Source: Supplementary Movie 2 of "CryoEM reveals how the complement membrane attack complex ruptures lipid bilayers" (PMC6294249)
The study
The authors combine cryoEM of the human MAC, an immune pore built from the complement proteins C5b6, C7, C8 and C9 added in sequence, with flicker spectroscopy, which measures thermal fluctuations of a vesicle's membrane from its contour in video.

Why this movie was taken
It shows single giant unilamellar vesicles (GUVs; synthetic DOPC:DOPE membranes, no cells) by phase contrast light microscopy, with no fluorescent marker. GUVs contain sucrose and sit in a glucose, salt and BSA solution. Top row, left to right: after C5b6, then C7 (label C5b7), C8 (C5b8) and C9 (C5b9). Bottom row, control: buffer replaces C5b6 (label Salt), then C7, C8 and C9. Individual GUVs were tracked through the steps, with 5 min incubation after each addition; videos were recorded for 30 s at about 30 frames per second. The eight panels are therefore different time intervals played side by side. No clock is printed and playback speed is not stated. Scale bar 10 µm.

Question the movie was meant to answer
Does the membrane's fluctuation, or the vesicle's appearance, differ between assembly steps, and between MAC and control conditions?

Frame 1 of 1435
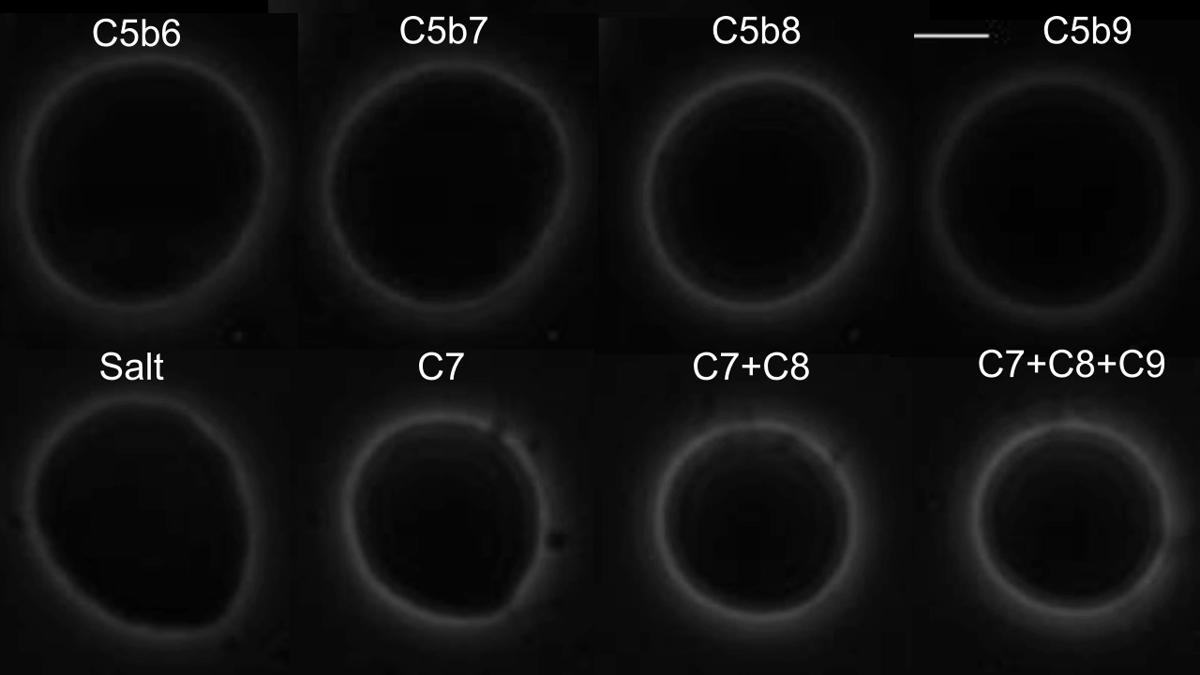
Each vesicle is a bare DOPC:DOPE bilayer around sucrose, with no cytoskeleton or metabolism, so any undulation should come mainly from thermal energy working against bending stiffness and tension. A membrane with area to spare can deform; one drawn taut stays close to a sphere. In MAC assembly, known from other work, C5b6 captures C7, which anchors the complex in the outer leaflet. C8 is the first to cross the bilayer, and many C9 copies then complete a β-barrel pore 10–11 nm wide (PMC12077172), far too small to see here. The experiment asks whether these steps change the membrane's mechanics, with C7, C8 and C9 lacking C5b6 as control.

At this instant the salt-only vesicle has clear excess area: its outline is egg-shaped with flattened sides and one tight lower corner, just outside which sits a small body. It is still distorted with C7, but smaller and nearly circular with C8 and C9, so rounding can happen without MAC, perhaps through osmotic change or membrane loss into the small bodies at its edge. The MAC vesicle, roughly 30 µm across, is slightly irregular at C5b6 and C5b7. At C5b8 it is smoother but still about 7% longer along one axis, so its spare area is not obviously gone; only C5b9 is close to a circle. The fainter C5b9 rim might reflect sugar exchange through pores, or merely focus. One frame gives shape, not fluctuation.

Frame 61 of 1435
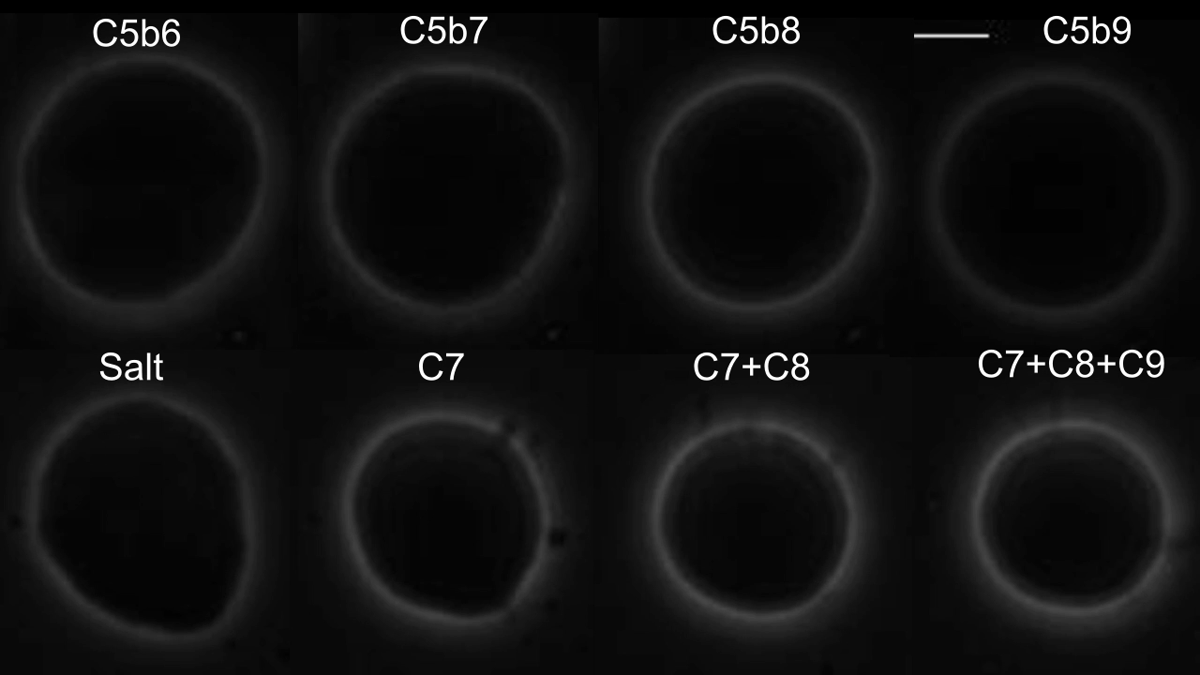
Thermal energy is now visibly bending the slack membranes, with outlines that shift and partly return rather than drift one way. The salt vesicle moves most: its upper shoulder rounds and flattens, the top narrows and the side straightens, while the blunt lobe at its lower end persists. It is probably redistributing excess area around a nearly fixed volume. Long-wavelength bends dominate because they cost least energy and relax slowest, against the drag of the surrounding fluid; shorter ripples should be present but too small to see.

The C5b6 and C5b7 vesicles also undulate, C5b7 gaining a flatter top and a sharper shoulder, so C7 anchoring has not made this membrane rigid. The C7 control flexes modestly and keeps its bulge. The four later vesicles all look quiet by eye, but not equally. The C7+C8 outline still wanders by about 0.55% of its radius and C7+C8+C9 by about 0.36%, against 0.30% for C5b8 and 0.19% for C5b9. The MAC-bearing membranes are therefore already the stillest, although higher tension and a stiffer bilayer would look alike here.

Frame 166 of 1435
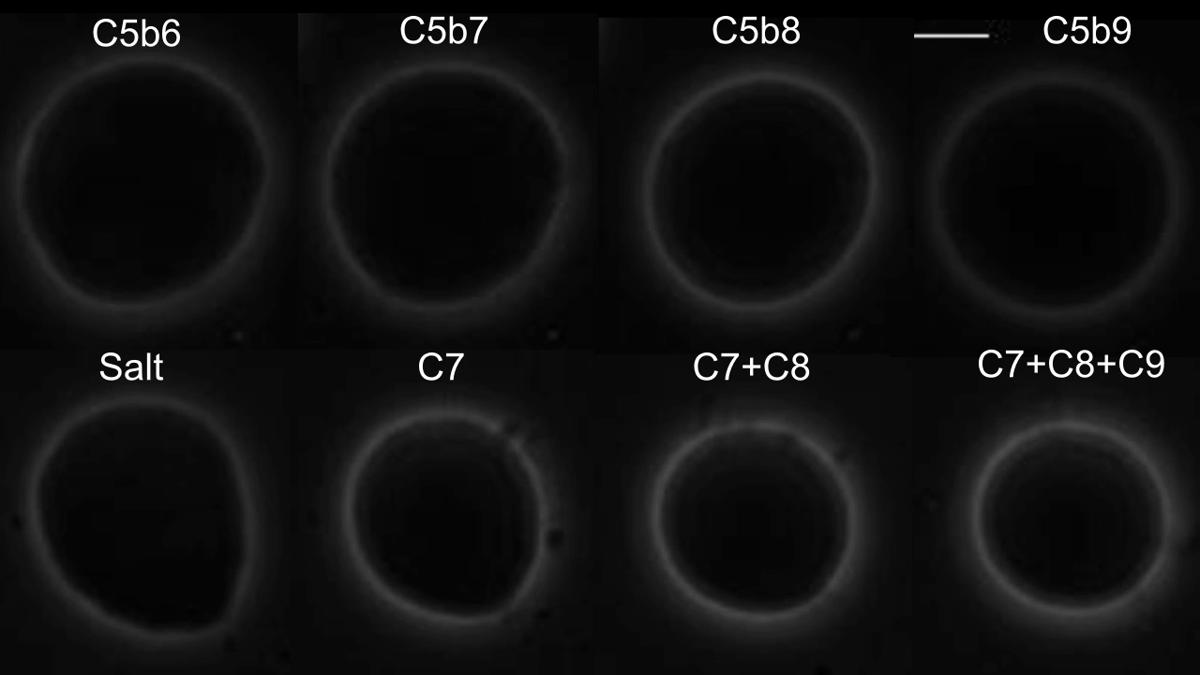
The slack membranes keep wandering among shapes of similar energy, as expected for thermal fluctuation about a soft equilibrium. The salt vesicle's top narrows to a blunt point, flattens on one shoulder, then broadens again, without steady shrinkage or rounding. Its lower lobe persists but now has a sharper corner and a nearly flat underside. That lasting asymmetry could be a very slow mode or local pinning; the outline cannot tell which.

C5b6 gains a blunt corner on one side with flatter flanks, and C5b7 loses its flat top while flattening lower down, so large-scale bending remains possible after C7 is added. The C7 control's bulge softens slightly but stays in the same place, more like the salt lobe than a passing undulation.

C5b8 and C5b9 stay the stillest, their outlines wandering by about 0.3% and 0.2% of the radius, against 0.5% for C7+C8 and 0.4% for C7+C8+C9. That separates MAC from control in these vesicles, but not stiffness from tension, which would need the spectrum of modes.

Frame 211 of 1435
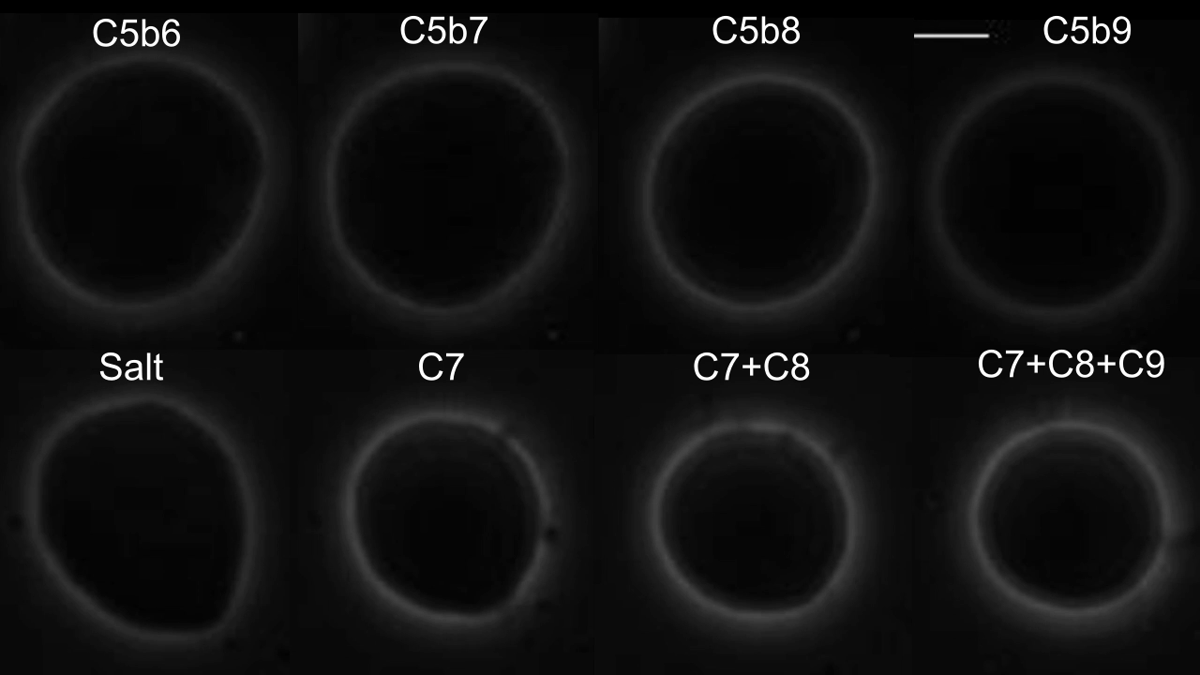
The slack membranes go on exchanging one broad bend for another, with no lasting change. In the salt vesicle, the top first flattens, then one shoulder, and the crown then draws into a blunt peak beside a flat opposite shoulder. Because the peak builds over many frames rather than jumping, it fits a long-wavelength undulation damped by fluid on both sides of the bilayer. The lower lobe persists with an equally sharp corner, still about two and a half times as curved as the vesicle on average, while the crown above it changes freely. A small body stays about 3 µm outside that corner, so local attachment is possible, though no contact is resolved.

In C5b6, the blunt corner shifts along the side and the flank below it flattens; C5b7 loses its lower flattening and becomes rounder, so its earlier angularity was transient. The C7 control keeps its bulge.

C7+C8 flattens very slightly, hinting at a little spare area, while C5b8, C5b9 and C7+C8+C9 stay almost unchanged. C5b9 neither collapses nor visibly fades further, so this interval shows no sign of rupture.

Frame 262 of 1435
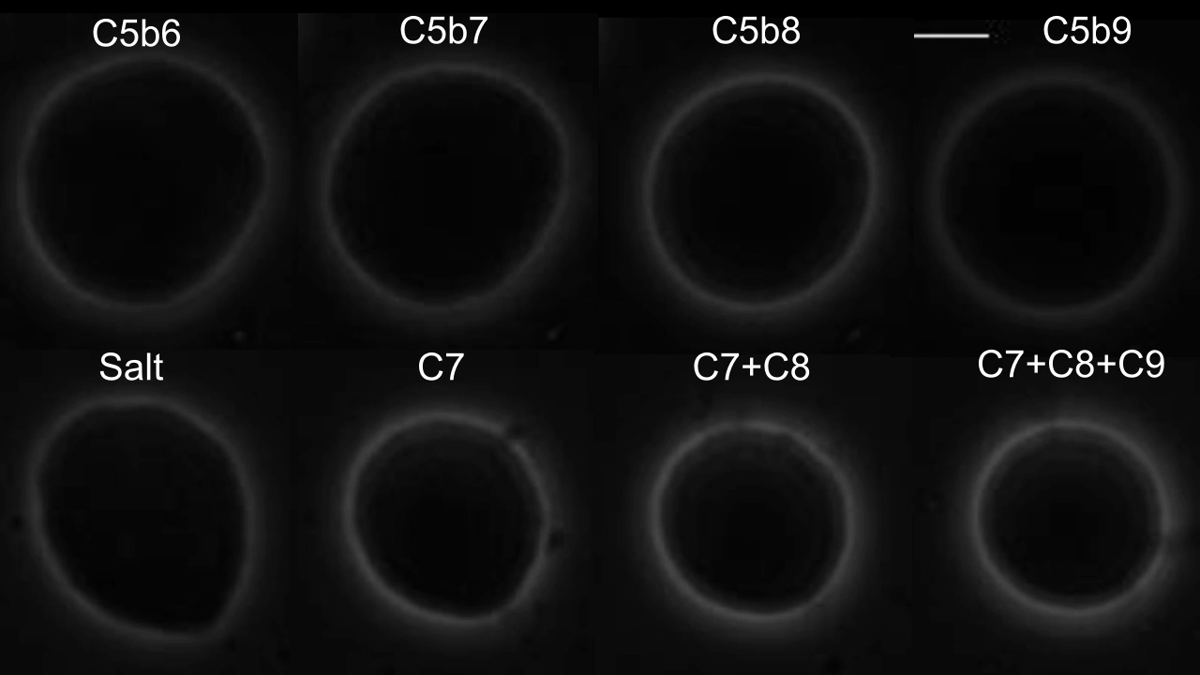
The slack membranes relax one bend and form another, as a thermally driven bilayer with spare area should. The salt vesicle's crown peak is gone within about eight frames, only some two new images, the top rounds, and it ends as a nearly flat crown. The lower lobe meanwhile holds its place and its sharp corner. The crown bend therefore decays much faster than the lobe, as expected if narrower bends relax sooner than whole-vesicle ones, though local pinning of the lobe is still possible.

C5b6 forms a blunt corner, rounds off, then forms it again on the same side above a flat flank. That return points to a reversible fluctuation rather than progressive remodelling by bound protein. C5b7 becomes slightly elongated along a diagonal, so it still bends broadly. The C7 control's lower bulge sharpens again, and C7+C8 flattens along one shoulder, supporting a small area reserve.

C5b8 and C5b9 hold their outlines most steadily, C5b8 while still slightly elongated. C7+C8+C9 is rounder than C5b8 yet undulates more, so shape alone does not explain C5b8's stillness.

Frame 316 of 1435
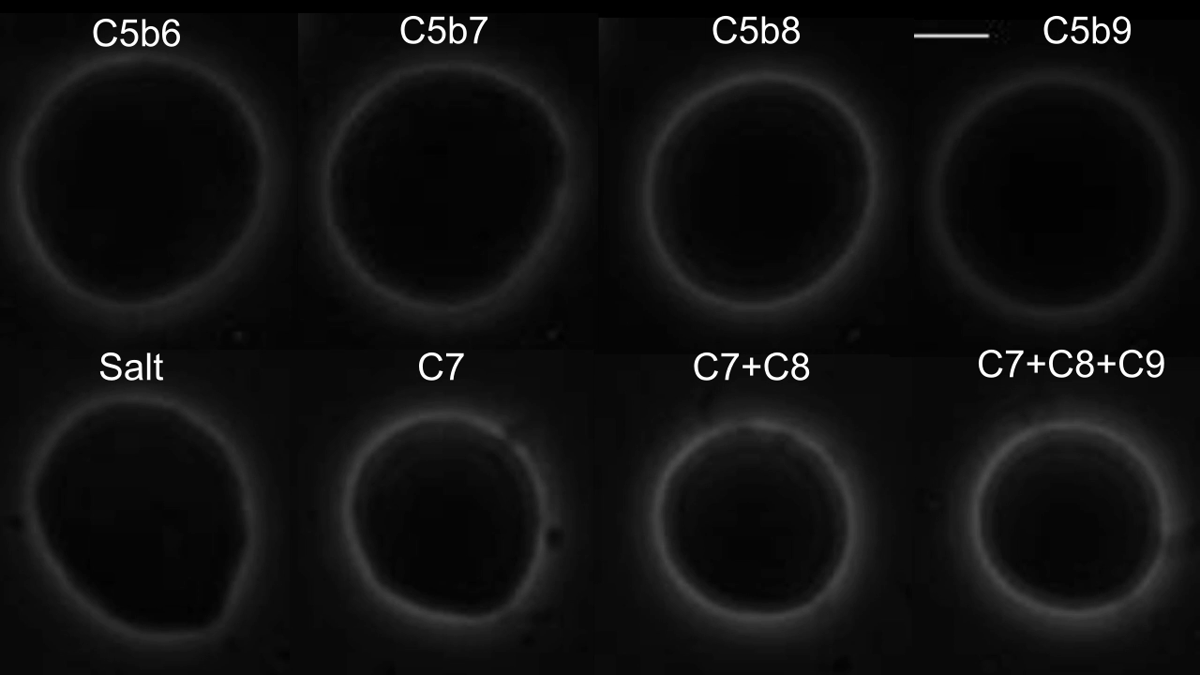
The slack membranes keep redistributing the same spare area, and the salt vesicle's two ends again behave differently. Its crown rounds, leans into a blunt peak with one flattened shoulder, then rounds again, while the lower lobe persists and becomes more distinct: its underside flattens and the flank above it straightens. The lobe has now outlasted several crown bends. A deep mode relaxing slowly would do this, but so would a local constraint, such as contact with the chamber floor or attachment to the small body just outside the lobe's corner, which also stays put.

C5b6 loses its blunt corner and becomes more evenly round, again reversibly. C5b7 sharpens one shoulder above a flattened flank, so it still makes broad bends after C7 is added. The C7 control keeps its lower bulge beside straighter flanks, while C7+C8 loses its slight shoulder flattening.

C5b8 and C5b9 hold their outlines. C7+C8+C9 looks equally quiet but its outline wanders about half as much again as C5b8's and about twice as much as C5b9's, so the difference between rows is real here, if too small to see by eye.

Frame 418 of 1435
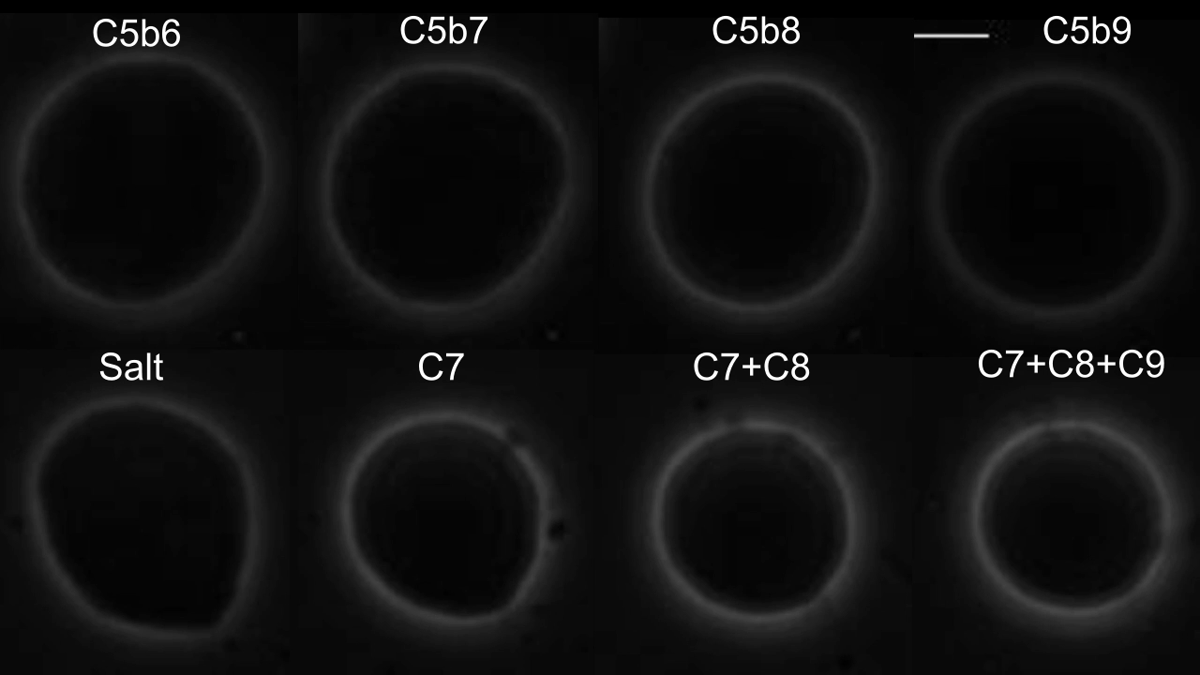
The salt membrane keeps trading one broad bend for another. Its crown leans to one side over a flattened shoulder, rounds, then puts a blunt corner on the opposite shoulder, which softens into a broad crown above a straighter flank. The lobe below survives all of this with a flat underside, so the upper membrane moves freely while something slower, or a local constraint, holds the lower end.

C5b6 bends again into a blunt upper shoulder, and C5b7 softens its sharp shoulder but keeps a flattened lower flank. The C7 control retains its bulge, and C7+C8 flattens slightly near its top, drawing on its small reserve.

C5b8, C5b9 and C7+C8+C9 keep their outlines. The C5b9 rim stays faint but is far from gone: it stands above the surrounding fluid about two-thirds as strongly as C5b6's and about half as strongly as C5b8's. If pores let sucrose and glucose mix, some refractive contrast therefore probably remains, so exchange is at most partial. The C5b9 rim is also broader than C5b8's, as a focus difference would make it, so the dimness does not prove perforation.

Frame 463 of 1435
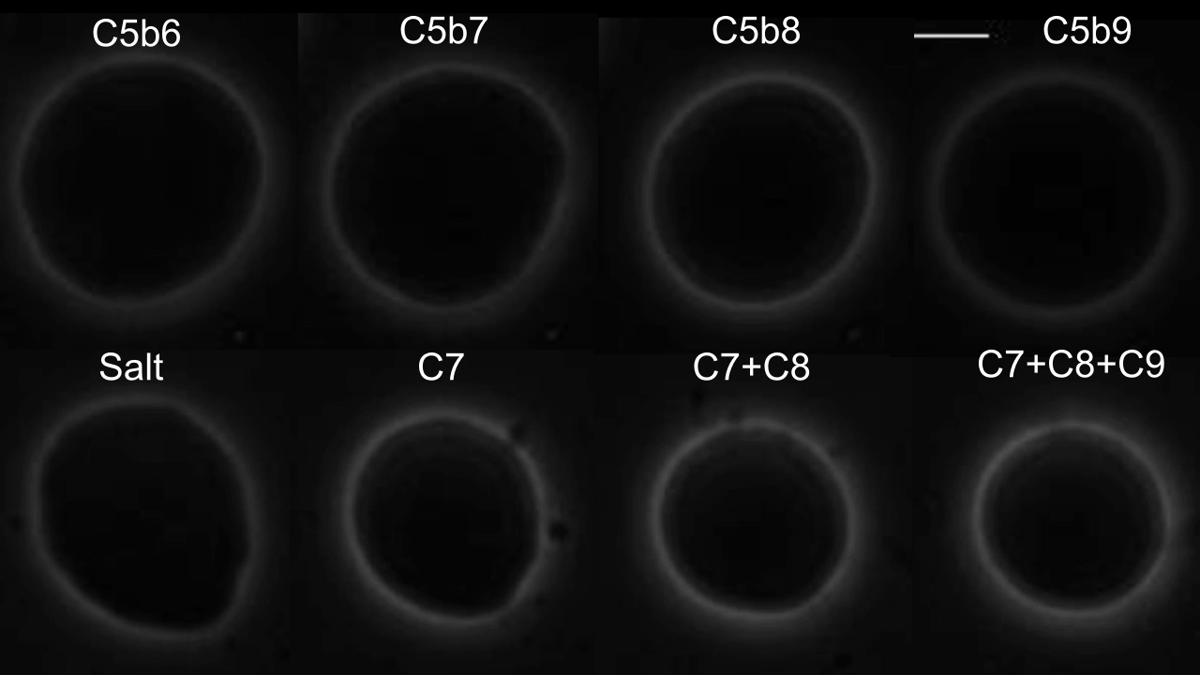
The slack membranes still have enough spare area to bend locally inward, which a taut bilayer would resist. In the salt vesicle, the crown first flattens and its far shoulder becomes angular; it stays broad for a while, then rounds again. By the end, the flank just above the lower lobe dips slightly inward, setting the lobe off as a rounder bulge. The lobe's flat underside has therefore softened, so any constraint there does not hold its shape fixed. A slow deep mode coupled to local attachment remains possible.

C5b6 softens its blunt shoulder, another reversible bend. C5b7 sharpens its shoulder again above a flattened, perhaps faintly hollow flank, so low tension survives C7 addition in this vesicle. The C7 control keeps its bulge beside a flattened flank, and C7+C8 loses its slight flattening near the top.

C5b8, C5b9 and C7+C8+C9 show no lasting shape change. C5b8 keeps the same slight elongation as C5b6 and C5b7 yet barely undulates, so loss of spare area is not the whole explanation for its stillness; tension or a stiffer bilayer must be holding it.

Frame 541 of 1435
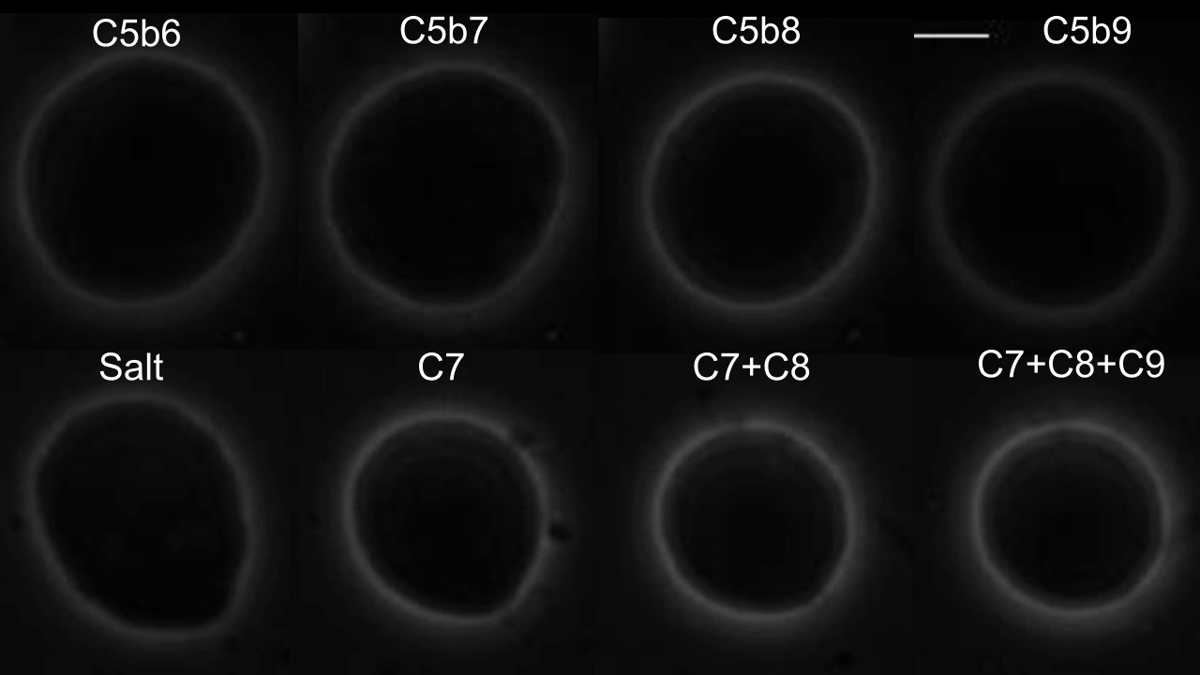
The slack membranes keep making and undoing broad bends, and the inward flank seen last time in the salt vesicle proves transient. That flank smooths as the vesicle becomes more egg-shaped. The broad, angular crown rounds, then ends with one long, flattened shoulder, while the lower lobe remains. Repeated loss of the indentation weakens the case for a fixed neck, but the lobe itself could still be a slow mode or held by local attachment.

C5b7 is the most informative MAC vesicle here: its sharp shoulder softens by about frame 502, re-forms near 528 and softens again by 541. This membrane therefore still bends reversibly after C7 is added, although the shoulder's return to one side suggests a biased resting shape. C5b6 develops a blunt crown between flatter shoulders. C7 straightens the flank beside its bulge, and C7+C8 again flattens one shoulder slightly.

C5b8, C5b9 and C7+C8+C9 show no lasting shape change, but C5b8 and C5b9 again fluctuate less (about 0.3% and 0.2% of the radius) than C7+C8 (0.5%) and C7+C8+C9 (0.4%).

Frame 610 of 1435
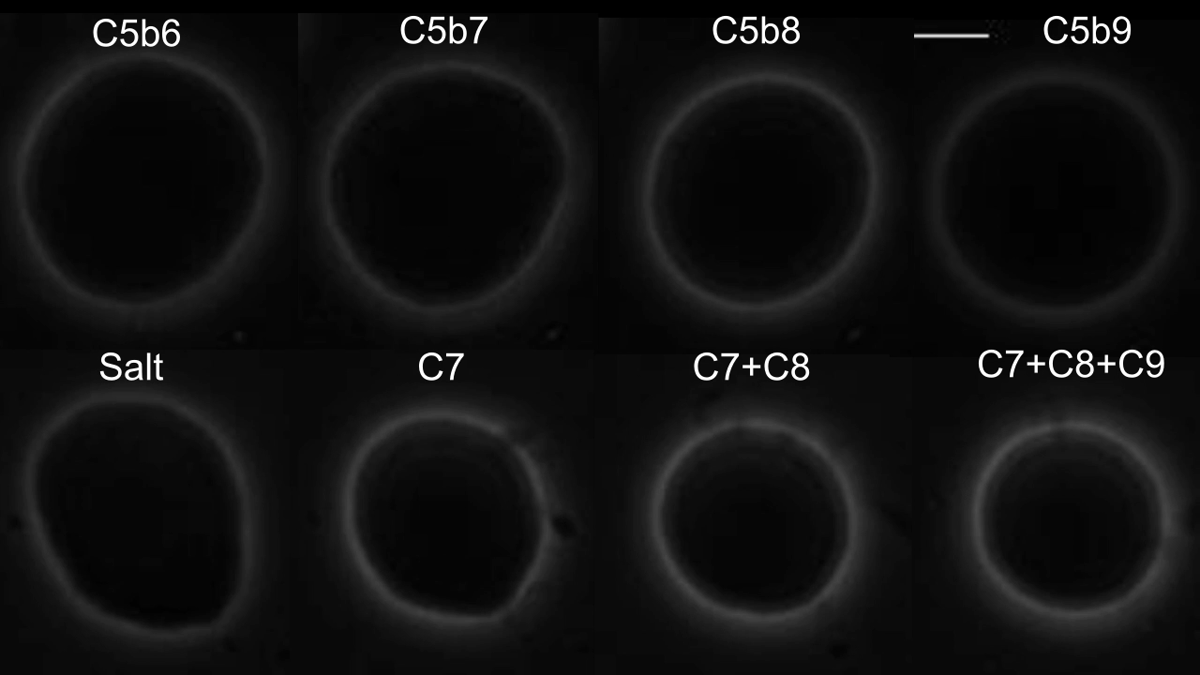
The slack membranes are still bending reversibly. C5b7 rounds off around frame 587, then rebuilds its sharp shoulder above a flat, faintly hollow flank, so spare area remains available after C7 addition. C5b6 ends with a similar blunt corner and flattened flank on the same side. If these panels follow one tracked GUV, that shape bias predates C7 and need not come from C7 anchoring.

The salt vesicle's crown broadens and its flank straightens, narrowing the lower lobe, whose underside flattens midway and then tilts. The C7 control carries a bulge at the same end, with a slightly sharper corner now. If it is the same vesicle, the lobe has outlasted a 5 min incubation, longer than bending modes at this size usually take to relax (seconds to tens of seconds). That favours a local constraint, such as attachment or attached lipid, over the slow mode I kept open.

C7+C8, C5b8, C5b9 and C7+C8+C9 show no clear change.

